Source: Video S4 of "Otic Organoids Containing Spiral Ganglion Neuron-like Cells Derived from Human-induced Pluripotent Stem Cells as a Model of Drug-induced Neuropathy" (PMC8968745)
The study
The authors grow otic organoids from human induced pluripotent stem cells (line WD39). The organoids carry spiral ganglion neuron-like cells on their surface. The authors film these cells live to see how they respond to drugs.

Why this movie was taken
Videos S3 and S4 go with the ouabain experiment, one apparently the untreated control and the other treated. The file has no caption of its own; from the file order and text, S4 is most likely the ouabain organoid (Na/K-ATPase inhibitor, probably 10 µM, added to the medium), but this is inferred. Organoids were cultured for more than 45 days. Green is EGFP delivered by AAV5 under the human synapsin-1 promoter, so it labels mainly neurons, both cell bodies and neurites. Single panel; each frame is a confocal z-stack merged into one full-focus image. Frames are 1 h apart, 49 frames; the printed clock runs from 0:00 to 48:00 (h:min). No scale bar is visible.

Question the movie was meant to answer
Do the fluorescence, size and shape of the labelled cells change over 48 h, and if so how and when?

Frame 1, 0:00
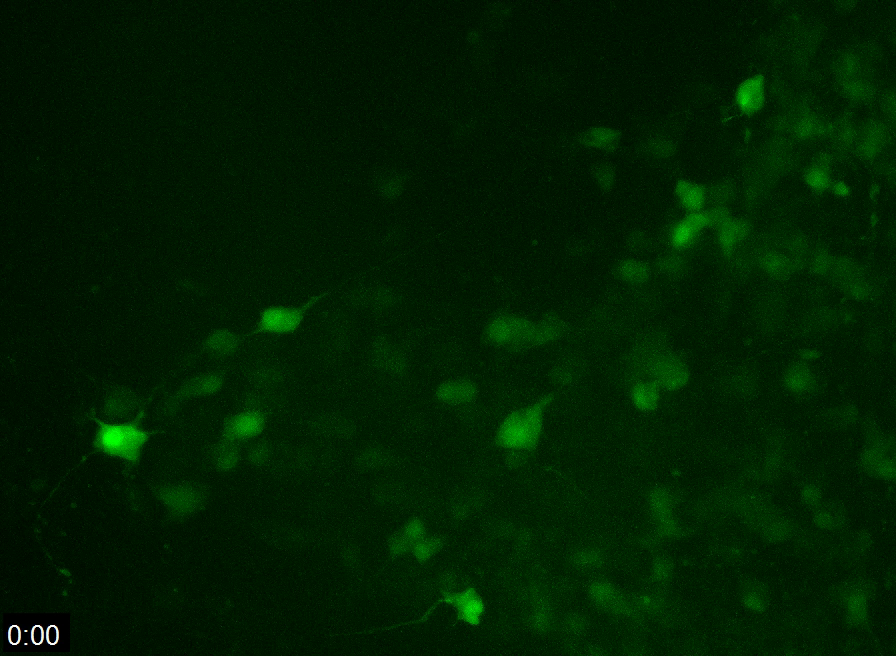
The organoid carries spiral ganglion-like neurons on its surface, human cells modelled on those that relay hair-cell signals to the brainstem. AAV5 has delivered EGFP under the synapsin-1 promoter, so cytosolic EGFP fills mainly neuronal somata and neurites, and its retention reports an intact plasma membrane. Neurons of this kind depend on the Na/K-ATPase, which spends ATP to export three sodium ions for every two potassium ions imported, holding the resting potential, cell volume and, through sodium-calcium exchange, low calcium. If this is the ouabain organoid, as inferred, the experiment blocks that pump; in other neurons, block leads to depolarisation, sodium and calcium loading, swelling or shrinkage, and death.

At the start the labelled neurons look structurally intact. The brightest has a smooth, angular soma with several short processes and one long, thin neurite, sparsely beaded and ending in a small swelling that could be a growth cone or a varicosity. A neighbour is bipolar, the classic spiral ganglion shape, and others extend single tapered processes. Brightness varies widely between cells, probably reflecting vector dose, promoter activity and depth, so dim, blurred somata are not necessarily sick. The sparse beading could be normal varicosities or early stress; one frame cannot separate them.

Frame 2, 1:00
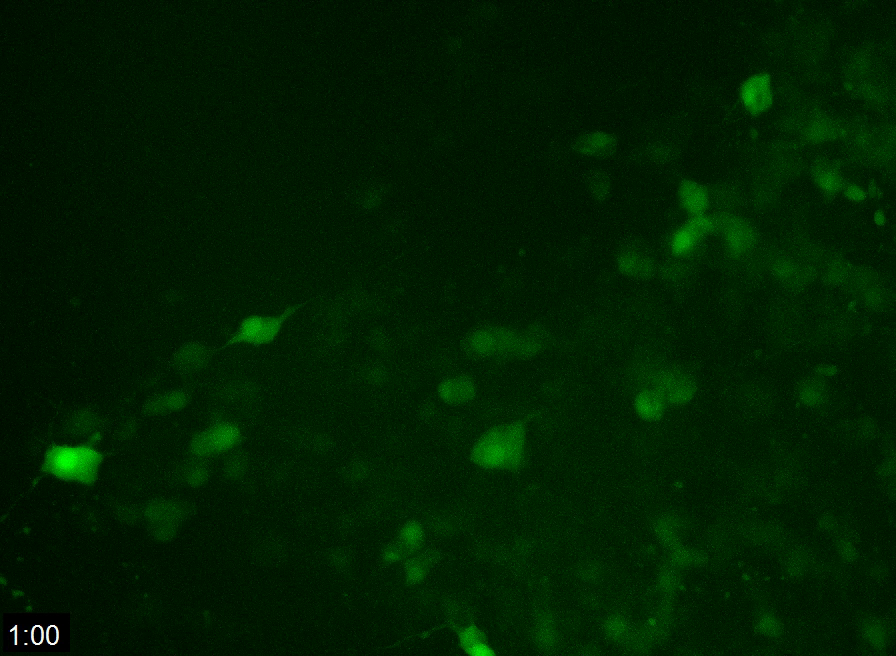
Within the first hour several labelled neurons broaden, and their fine processes become harder to follow. The isolated neuron near the far edge gains about a third in outlined area, the pear-shaped neuron about a fifth and the bipolar neuron less, while total EGFP in each hardly changes. The brightest soma is slightly fuller; its short processes and long neurite remain, though one process is now a blunt stub. The pear-shaped neuron's tapered process has thinned. This fits early pump block: sodium and chloride would accumulate, water follow, and cytoskeletal strain or calcium entry could bead the neurites. The neurite of the lowest bright neuron is fainter and now carries a distinct bead. The bipolar neuron keeps both processes.

Neurons also move apart, by more than a soma length in the outer cluster around the brightest cell and much less in the deep tissue, as a shared displacement rather than individual migration. The organoid is probably flattening, settling or swelling, and that could itself broaden somata at the margin. It explains the far-edge neuron less well, because its surroundings barely stretch and its outline stays sharp. EGFP is still retained, so these cells have not lysed.

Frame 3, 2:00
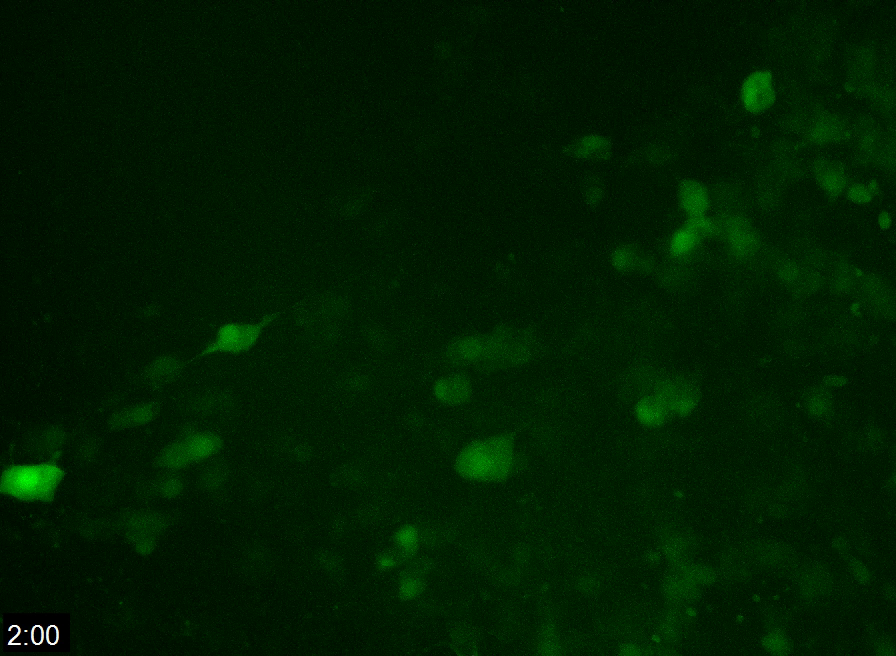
The neurons keep swelling, but unevenly, and none visibly lyses. The pear-shaped neuron and the isolated neuron near the far edge now cover over one and a half times their starting area. They dim as they widen, while their total EGFP stays within about a tenth of its starting value, which is what a fixed pool of EGFP would do in a cell taking up water, as expected if pump block lets sodium and chloride in. Flattening of a cell could look the same. The bipolar neuron broadens too, by roughly a quarter, but keeps both processes, and several dimmer somata barely change, so any injury is not uniform. The pear-shaped neuron's tapered process thins to a faint thread from one corner, and the far-edge neuron goes from angular to a smooth oval, its fine process no longer visible.

The outer cluster again slides outward together, by about a soma length, while cells deeper in the organoid barely move, so the tissue is probably still spreading or settling. One dim elongated profile lengthens roughly along that direction, suggesting stretch or two overlapping cells separating. This movement carries the lowest bright neuron and the brightest cell's long neurite out of view, so their absence is not evidence of degeneration.

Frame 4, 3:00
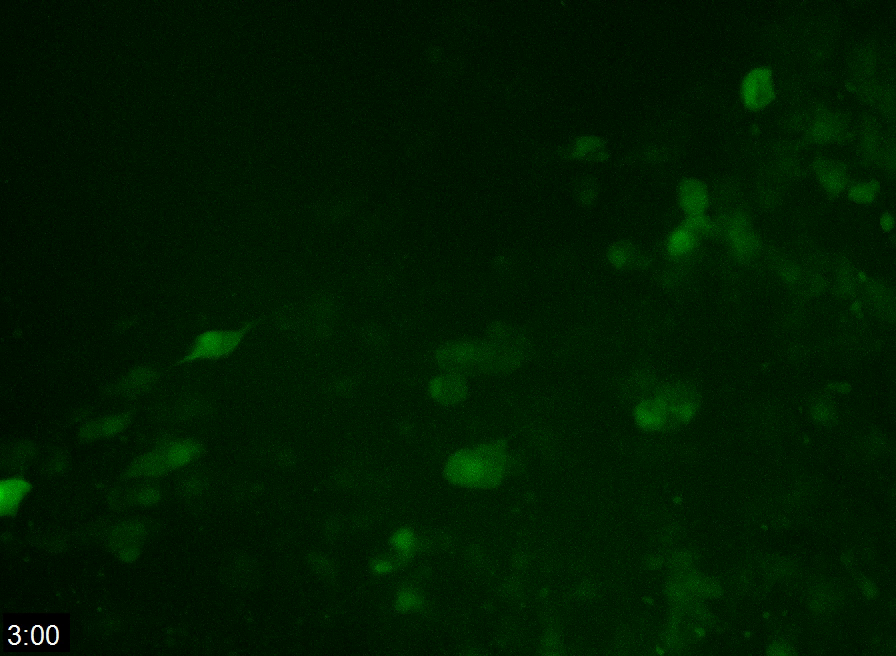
The organoid's outer margin is still being stretched. The outermost neurons shift furthest, those in the middle less, and those deeper barely move, a gradient that fits tissue spreading over its support better than cells crawling individually. The bipolar neuron becomes a longer, fuller spindle along this direction and keeps EGFP and both processes, so its membrane and cytoskeleton probably still hold. The dim elongated profile beside it now tapers smoothly from one rounded, brighter region, probably the nucleus or the thicker cell body, making one stretched neuron likelier than the two separating cells I suggested.

The pear-shaped neuron stops widening, so its swelling has probably levelled off, and its process persists as a thin thread rather than disappearing. The far-edge neuron stays enlarged and shows a clearer dark streak in its EGFP, perhaps an early vacuole or just a fold. The slight dimming at this hour affects cells and surrounding haze alike and should not be read as leakage; the companion recording dims by the same fraction at the same time. The brightest neuron is leaving the view still bright, and no cell visibly lyses.

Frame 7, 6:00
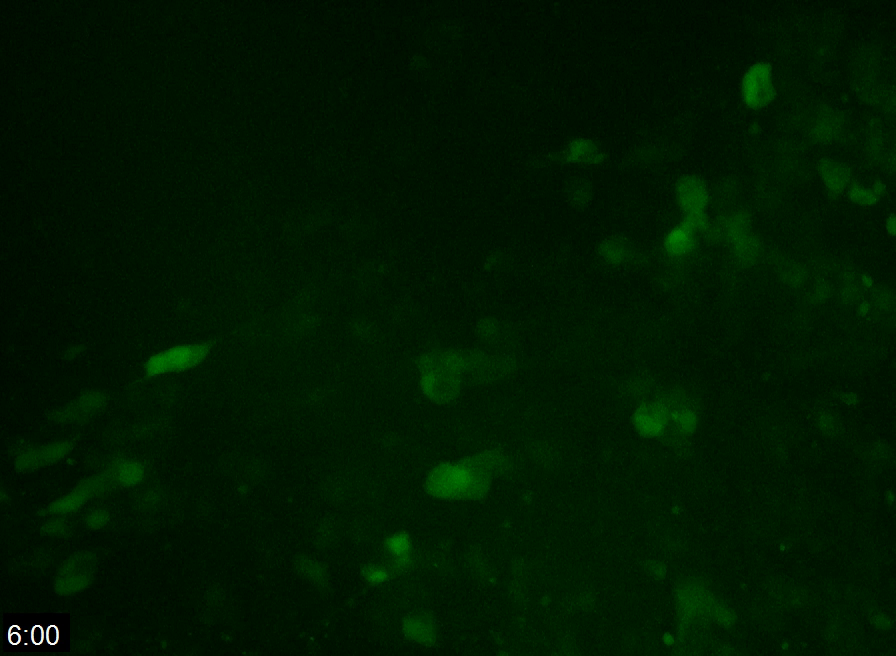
The pear-shaped neuron now shrinks back from its early swelling: its outlined area falls by about a fifth between 3:00 and 6:00, with little further loss of EGFP, while its shoulder lengthens into a faint lobe. Transient swelling followed by recovery is known from human glioblastoma cells in ouabain, where later potassium loss draws water out (PMC4190379); here that mechanism is a guess. The far-edge neuron stays enlarged, so recovery is uneven.

The bipolar neuron, until now the best preserved, begins to lose its shape. By 5:00 its outer end is blunt with only a faint thread beyond it, and by 6:00 the soma is a stubby cylinder, the opposite process reduced to a short taper. Cytoplasm has probably drawn back into the soma, or the soma has swelled into the process bases. Either fits sodium and calcium loading, which would weaken microtubules and actin, though tissue strain could also contribute.

The margin still spreads outward, a little more slowly each hour. Its dim elongated profile now resolves into a round body and a separate elongated one joined by a fainter bridge, so two neurons sliding apart again seem likelier than my single stretched cell. A round neuron beside the pear-shaped cell shows a darker centre, possibly a vacuole.

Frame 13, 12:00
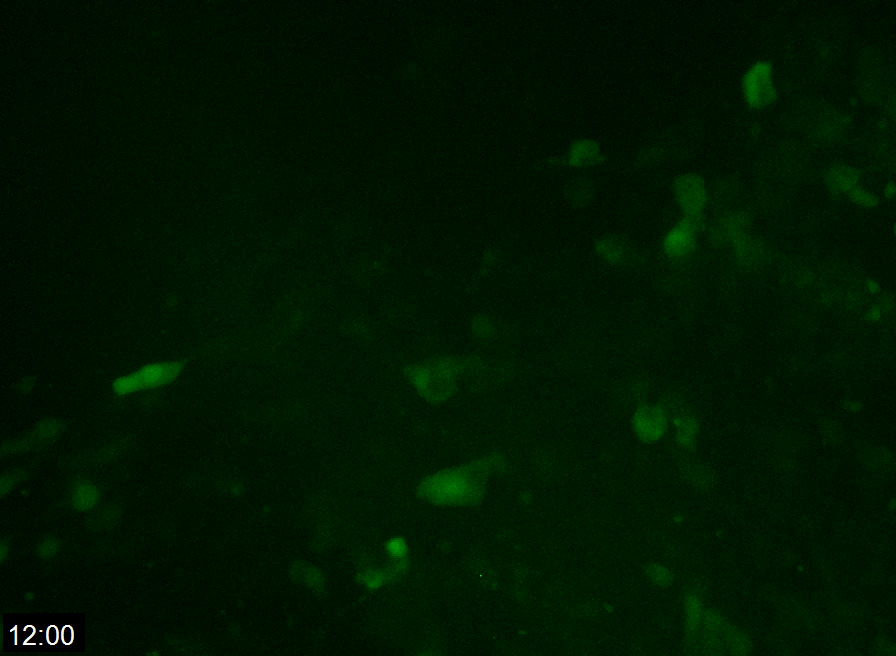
The labelled neurons still hold their EGFP at 12 hours, so their membranes remain sealed while their shapes change slowly. The bipolar neuron's blunt outer end becomes a rounded knob behind a slight waist by about 8:00 and persists, while its inner taper and faint thread remain. The knob could be a retracted process stump or a swollen process base; its persistence suits either better than transient blebbing. The cell also lengthens slightly, so uniform rounding does not fit.

The pear-shaped neuron narrows back almost to its starting area, whereas the far-edge neuron stays enlarged. Near the lower edge a different change begins: a round labelled body, joined to a curved neighbour with a thin process, gets smaller and brighter while its total EGFP holds steady. That is what condensation of the cytoplasm would do.

The margin keeps spreading, more slowly later on, and the joined pair there separates completely, confirming two cells, before the elongated one leaves view.

Human pumps can be sensitive: 100 nM ouabain already shifts sodium and potassium in human endothelial cells within 6 hours (PMC5366943). Survival therefore suggests cells tolerating altered gradients without lysis, incomplete block, or an untreated organoid. EGFP is long-lived, so its retention does not show that protein synthesis continues.

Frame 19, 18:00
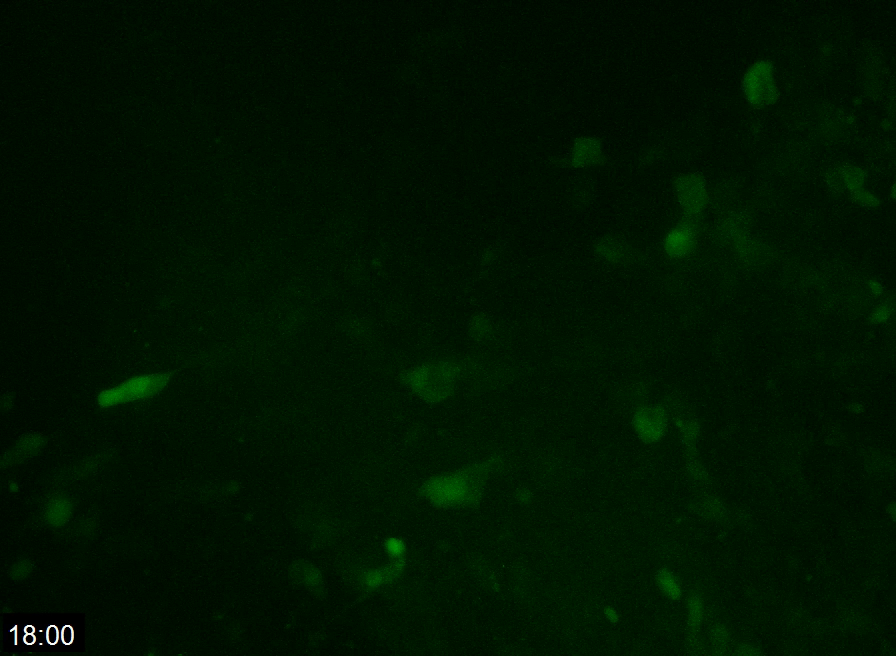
The neurons hold on: from 12 to 18 hours none abruptly loses EGFP, the signal expected to vanish within a frame or two when a membrane ruptures. The bipolar neuron keeps its blunt outer knob, inner taper and faint thread while riding slowly outward, so its early remodelling has largely stopped. The margin still spreads past nearly stationary deeper cells, by slow tissue movement rather than neuronal crawling.

Several deeper neurons dim gradually without clearly expanding, including the pear-shaped cell, its round neighbour and the far-edge neuron. Bleaching, focus drift, slow leakage or falling EGFP synthesis could each do this. Loss of cell potassium is known to inhibit protein synthesis sharply (PMC5366943), but dimming alone cannot show that. The round neighbour's dark centre persists at most hours and only blurs at 18:00, so a vacuole or an unlabelled region still fits. The round body near the lower edge does the opposite of fading: it goes on shrinking while its EGFP stays concentrated.

Also near the lower edge, two small profiles sharpen into bright, elongated bodies, one shifting slightly. They could be compact cells entering focus or condensing, dying fragments.

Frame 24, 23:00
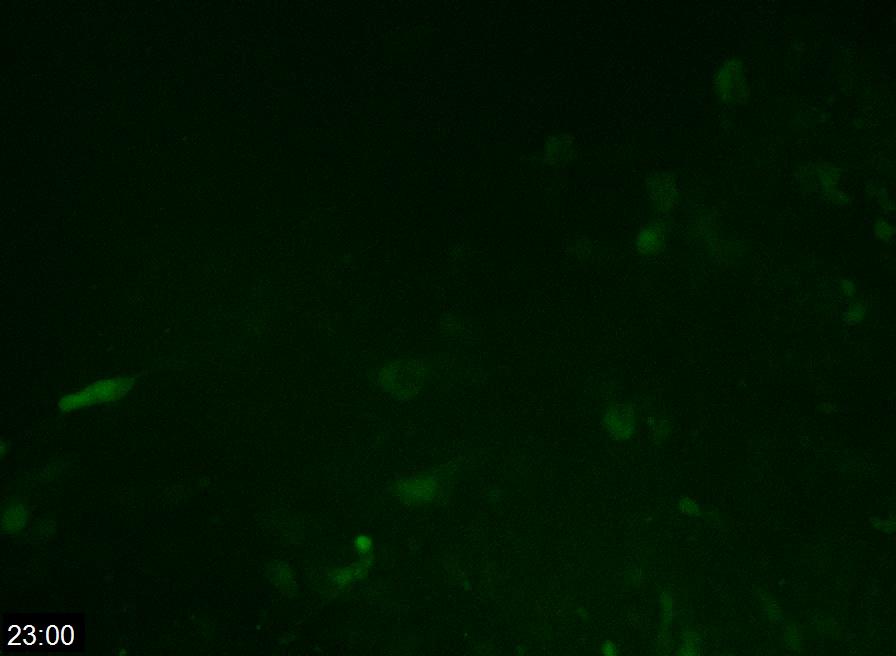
The neurons dim together rather than dying one by one. Between 21:00 and 23:00 the pear-shaped cell, the far-edge neuron and the deeper somata all fade, and even the bipolar neuron weakens, yet their outlines persist. The loss is graded across the organoid, from nearly half in the far-edge neuron to about a quarter in the bipolar neuron and least in the round body near the lower edge. Abrupt lysis would strike individual cells, so a shared cause such as a tilt or change of focus is likelier; a common fall in EGFP synthesis after pump block would probably be more gradual.

The bipolar neuron keeps its knob, waist and inner taper, so its remodelled shape is holding, though the thread beyond it is almost too faint to follow. The dark centre of the pear-shaped cell's round neighbour is still there.

At 23:00 every anchored cell, deep or marginal, shifts by the same distance within one hour, so the whole organoid or stage has moved. Near the lower edge, compact bodies change position or disappear between hours, suggesting loose fragments or motile cells rather than anchored neurons.

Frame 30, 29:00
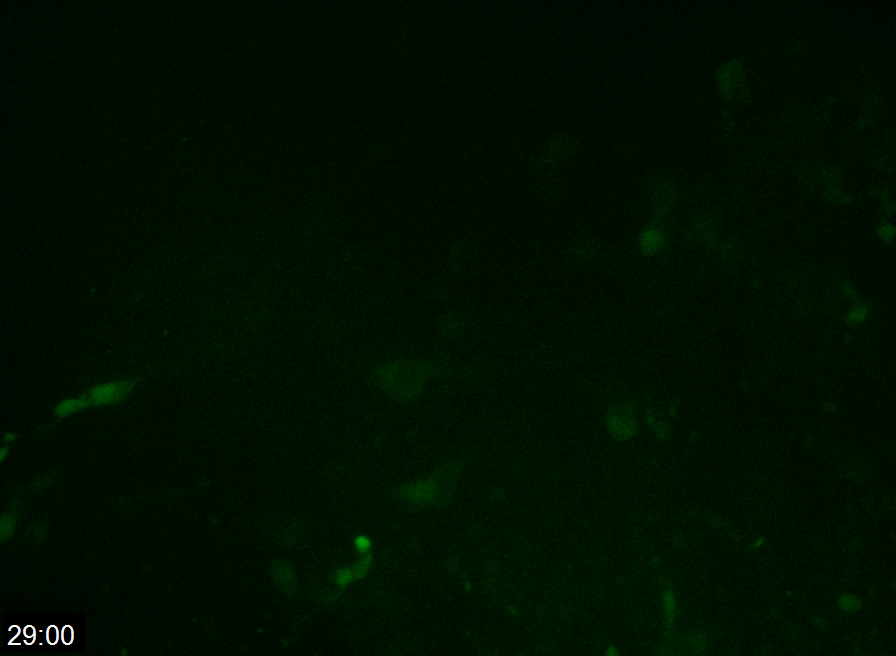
The bipolar neuron starts remodelling again, so I was wrong to call its shape stable. By 29:00 its waist has narrowed to a thin, dim bridge between the outer knob and the soma. The inner end hardly moves while the knob shifts slightly outward, so slow marginal stretch could be drawing out a weakened neck; local collapse of the cytoskeleton would look similar. Both lobes keep EGFP, so neither has visibly leaked.

Near the lower edge, one compact oval cell loses its faint tail after 23:00, then travels several body lengths in one direction past stationary neurons, apparently fastest after 27:00. Its persistent course and intact form favour a motile cell over a drifting fragment. If it crawls, it has ATP and working actin, so any pump block has not stopped every cell. Promoter leak in a non-neuronal cell, or a migrating immature neuron, is possible.

Deep somata dim further but partly rebound at 25:00, so much of the fading is probably optical.

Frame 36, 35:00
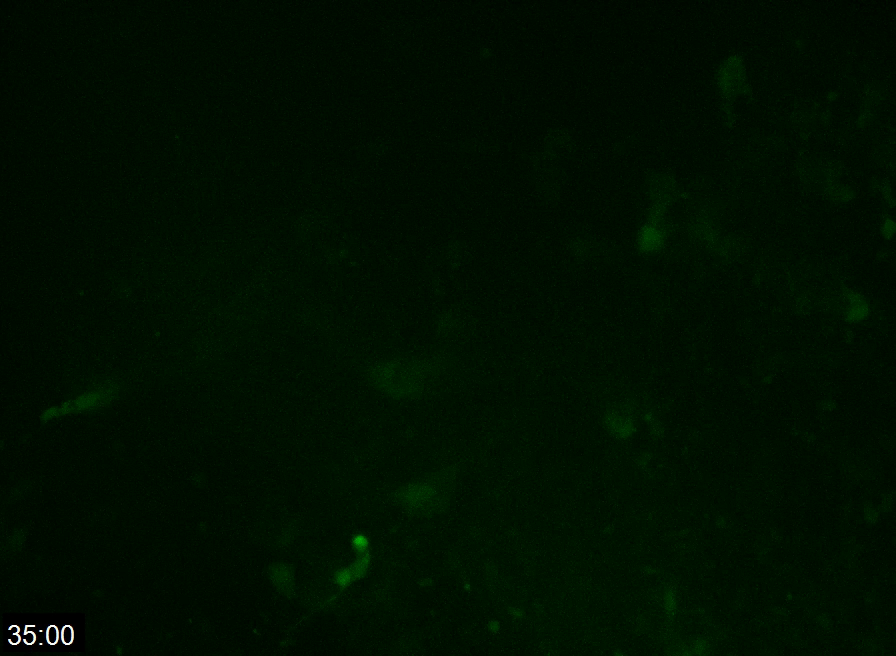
The bipolar neuron is now breaking down, the clearest sign of degeneration in a single cell so far. It holds its two lobes until about 31:00, then dims from 32:00 onward, losing about half its peak EGFP by 35:00. By then the outer half is a row of small beads with dark gaps and the soma a hazy remnant, its inner taper blurred. Beading suggests the cytoskeleton is failing and the cytoplasm is fragmenting or filling with vacuoles, so the stretched neck I described at 29:00 was probably an early part of this. EGFP fading over hours, without vanishing abruptly, fits slow leakage or breakdown better than sudden lysis. The deep somata lose less over these hours, so a shared optical cause explains only part of it. Delayed death after prolonged pump block could produce this, but so could stress in an untreated organoid.

Other neurons change in their own ways. The far-edge neuron becomes ragged, with a beaded tail now trailing from its soma. The compact round body near the lower edge stays bright, but partly because it is still shrinking; its diameter is now little more than half that of the first hours. Its curved neighbour keeps a thin process. The motile oval cell moves on at 30:00 and is then lost from view.

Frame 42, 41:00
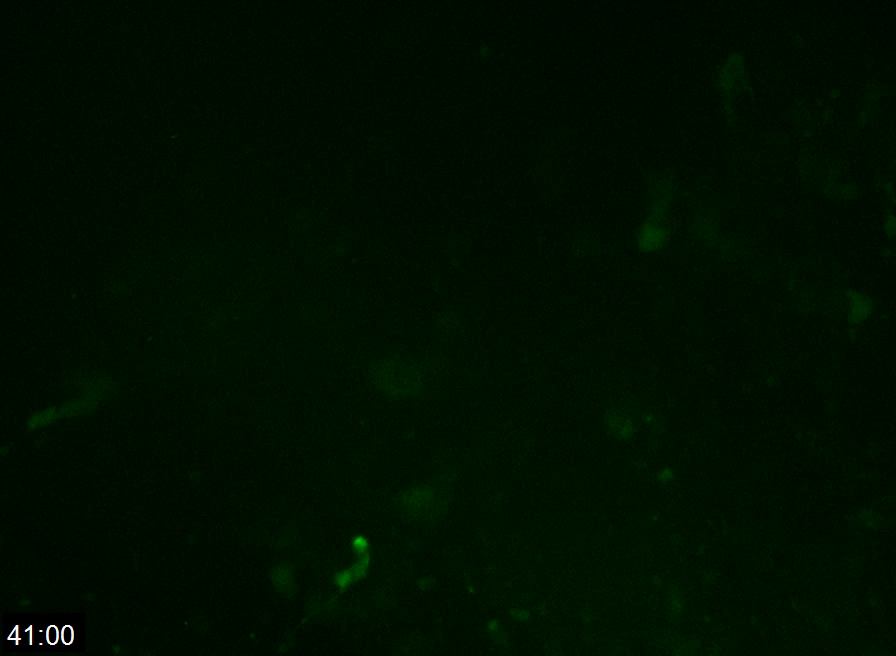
The bipolar neuron deteriorates slowly rather than falling apart. From 35:00 to 41:00 its outer half slides a little further outward as one continuous strand, its bead pattern persisting to about 40:00 and then blurring, while the soma fades to a haze. My "breaking down" at 35:00 was therefore too final: the beads have not separated, and vacuoles or local swellings within one cell fit better than fragmentation. Its remaining EGFP argues against complete membrane rupture, although cross-linked or trapped EGFP can outlast a cell's death.

The deep somata fade gradually, which still cannot separate bleaching from loss of EGFP, and the far-edge neuron keeps its frayed outline and beaded tail. The round body near the lower edge reaches about half its early diameter and roughly a quarter of its area, yet keeps most of its EGFP. Such condensation resembles the shrunken somata of rat spiral ganglion neurons after one to three days in ouabain (PMC3818842), so brightness here may mark a compacting cell rather than a healthy one. The curved body beside it keeps its thin process, so its cytoskeleton probably persists.

A small compact body among the deeper cells becomes distinct from about 37:00, then stays put, perhaps a settled cell or debris.

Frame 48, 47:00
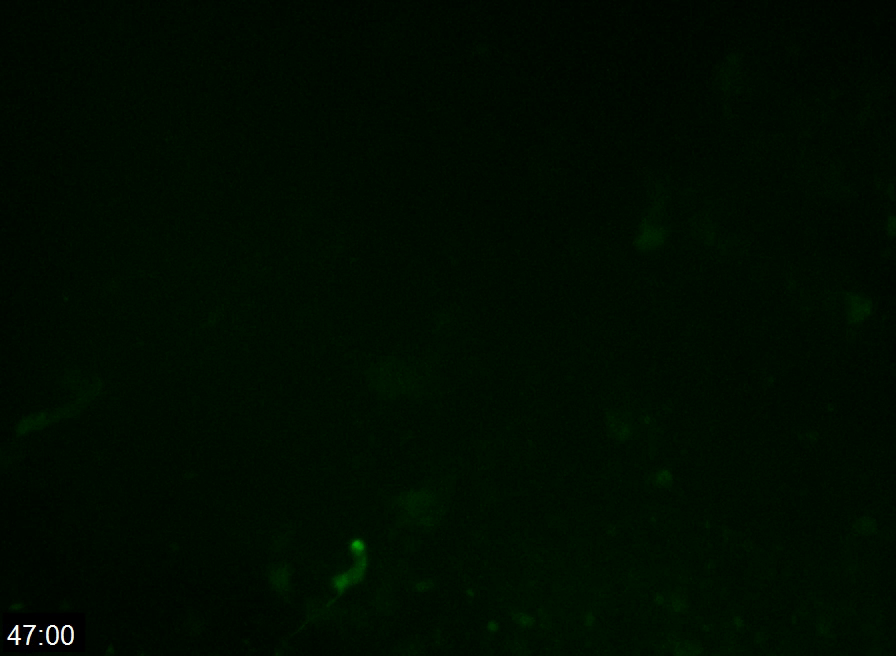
The labelled neurons fade further without a visible wave of lysis. The faint deep somata lose most of their remaining contrast, with a shared drop at 42:00 that does not fully recover and another dip at 47:00, yet they keep their places. The surrounding haze drops too, and the companion recording dips in the same two hours, so part of this loss is optical; falling EGFP synthesis or slow leakage could add to it, and a faded soma is not proof of a dead neuron.

The bipolar neuron still slides slowly outward as one faint strand, its soma barely above background. It shows no recovery, but no break either, consistent with lasting injury.

Near the lower edge, the round body, curved body and thin process stay bright and shift together by a small amount. The round body has stopped shrinking, at about half its early diameter. The two bodies now look continuous, but they were distinct in the first hours with only dim material between them, so two joined cells and one cell with a condensed end both remain possible. The persistent process suggests a surviving cytoskeleton, but cannot show that pumps work or that the cell can fire. Several compact bright bodies also sit along the lower edge, perhaps debris or small cells.

